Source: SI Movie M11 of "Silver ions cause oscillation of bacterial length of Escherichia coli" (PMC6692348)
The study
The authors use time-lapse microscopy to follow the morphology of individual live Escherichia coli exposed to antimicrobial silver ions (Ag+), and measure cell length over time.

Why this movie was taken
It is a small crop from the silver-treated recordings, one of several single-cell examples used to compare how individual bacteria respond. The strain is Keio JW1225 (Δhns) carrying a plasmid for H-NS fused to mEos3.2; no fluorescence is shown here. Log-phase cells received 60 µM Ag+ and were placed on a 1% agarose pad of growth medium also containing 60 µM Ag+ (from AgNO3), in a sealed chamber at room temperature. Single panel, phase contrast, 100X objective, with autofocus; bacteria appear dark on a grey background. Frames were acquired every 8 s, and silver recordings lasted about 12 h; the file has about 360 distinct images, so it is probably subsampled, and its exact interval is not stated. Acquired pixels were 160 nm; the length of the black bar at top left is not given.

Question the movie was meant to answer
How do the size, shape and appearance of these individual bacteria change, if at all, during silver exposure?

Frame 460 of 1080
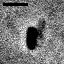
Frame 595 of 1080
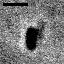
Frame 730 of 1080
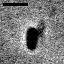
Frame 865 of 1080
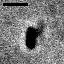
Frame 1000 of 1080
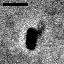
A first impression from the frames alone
Residue at the bend outlasts the rest of the ghost and becomes its dominant feature. Just after lysis (frame 401) the bend is not clearly darker than the outer tip. From about frame 554 on, the bend is the darkest part, and in frames such as 677, 770 and 1078 it looks continuous with the rod's shoulder, while both arms have paled. The site coincides with the suspected division plane. Selective retention could reflect nucleoid, silver-aggregated protein, septal wall or a silver deposit. It might also have become more compact or shifted slightly toward the free end, which simple leakage would not predict.

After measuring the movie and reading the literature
A burst bacterium's ghost darkens near its constriction
In the one silver-treated E. coli pair seen to burst, most of the ghost faded for hours, but the initially paler stretch at and just above the division constriction became darker, so the lasting dark spot there was not simply kept from the start; what it is made of is unknown.

One limit comes first. I initially read the profiles as two remnants moving together. A test in which each position may only fade in place reproduces that apparent movement almost exactly. Transport is therefore not shown. What such fading cannot produce is a zone that gets darker, and that is what remains.

This is one ghost of one seen. The paper counts about 2% explosions, and no second abrupt lysis was found in M1 or M2; M1 is the same recording as M11. Nothing here can be generalised to silver-treated cells.

Before lysis the object was a pair in late division: its outline is notched at row 33, and the almost unclipped M1 shows a paler constriction there. Both arms lost most contrast between file frames 393 and 395; the paper's panel narrows this to images 8 s apart.

The first reader is right that residue near the bend outlasts the rest. The tip fades from -77 to -33 grey levels and the lower arm from -23 to +3, while the bend region goes only from -75 to -66. This survives subtraction of the rod's mirrored flank.

It was not simply kept from the start. Just after lysis there were two foci, one in the upper arm (row 23.7) and one about 0.4 um below the constriction (row 35.4), with a paler gap between. The gap, rows 29-33, then darkened from -42 to -63 over some four hours and levelled off by 500 min, while rows 35-38, the original lower focus, paled by 19-33 levels. Background beside the gap changed by 1 level or less, so a general halo or focus change is unlikely. M1 shows the same.

Evidence against a strong claim: total ghost contrast more than halves; an M1 bend window is nearly flat; the ghost lies in the neighbour's halo; and a thin constriction may look pale for geometric reasons.

My best reading, at about even odds, is compaction of insoluble remains and envelope toward the middle of the ghost. Deposition, sticking to the neighbouring rod, optics and septal retention remain open. Identity is untested: no DNA, protein, wall or silver label was recorded.

The paper shows these frames in Fig. 2D and calls them a burst, but does not mention the residue in what I read or searched; the supplement adds nothing. The nearest paper I opened, PMC3869158, reports E. coli ghosts that keep DNA after osmotic lysis, so a lasting remnant is ordinary. Only its slow local darkening near a constriction is left, in one case. A DNA dye followed through lysis would settle it.

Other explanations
1. Fading in place with a persistent middle (about 12% as the whole account). For: reproduces the peak drift fully. Against: cannot make rows 29-33 darker.
2. Retention at septum or bend (about 10%). For: the late mass (rows 29-34) overlaps the constriction at row 33, and the bend disc fades least. Against: the zone at and above the constriction was paler than both foci at first; the early lower focus, about 0.4 um below, paled. A thin constriction could also look pale for geometric reasons, so retention is weakened, not excluded.
3. Silver or other deposition on debris, or debris sticking to the rod's shoulder (about 13%). For: rows 29-33 gain contrast, strongly on the rod side (columns 36-38). Against: tip and lower arm pale in the same medium. Needs elemental mapping.
4. Optical change: halo, focus, rod blur, or small tilt of the ghost (about 12%). For: the ghost sits in the rod's halo, and nonlinear overlap cannot be removed. Against: controls beside the gap change by 1 level or less, mirror subtraction, M1.
5. Rod bulging (under 3%). Its free right edge at rows 38-42 is stable within about 0.2 px.

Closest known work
PMC3869158 (opened, passages): osmotically shocked E. coli form cell-shaped ghosts that lose protein but keep DNA. Same: sudden lysis, shape-keeping ghost, retained remnant. Differs: osmotic shock, observation up to 2 min. Left as new: hours-long darkening of one zone near a constriction, in one event.
PMC8372035 (opened): beta-lactam lysis; no match for ghost, nucleoid, debris.
PMC11774018 (opened, passages): LL37 on E. coli; nothing returned on residue changing place.
PMC6298785 (abstract only): LL37 retained in growth-inhibited cells.
PMC6692348: source paper.

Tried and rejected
My first claim that two remnants migrate and merge: withdrawn, since a fade-in-place null gives the same peak drift. Rejected as full accounts: rod blur by mirror model, drift (aligned and unaligned agree), repeated frames, focus or lamp change, clipping (M1), halo loss. No second abrupt ghost in M1 or M2. In M1 a small fixed bend window was almost flat (-63 to -58) and a shoulder window went -50 to -60, noisily. Literature searches found nothing on post-lysis relocation.

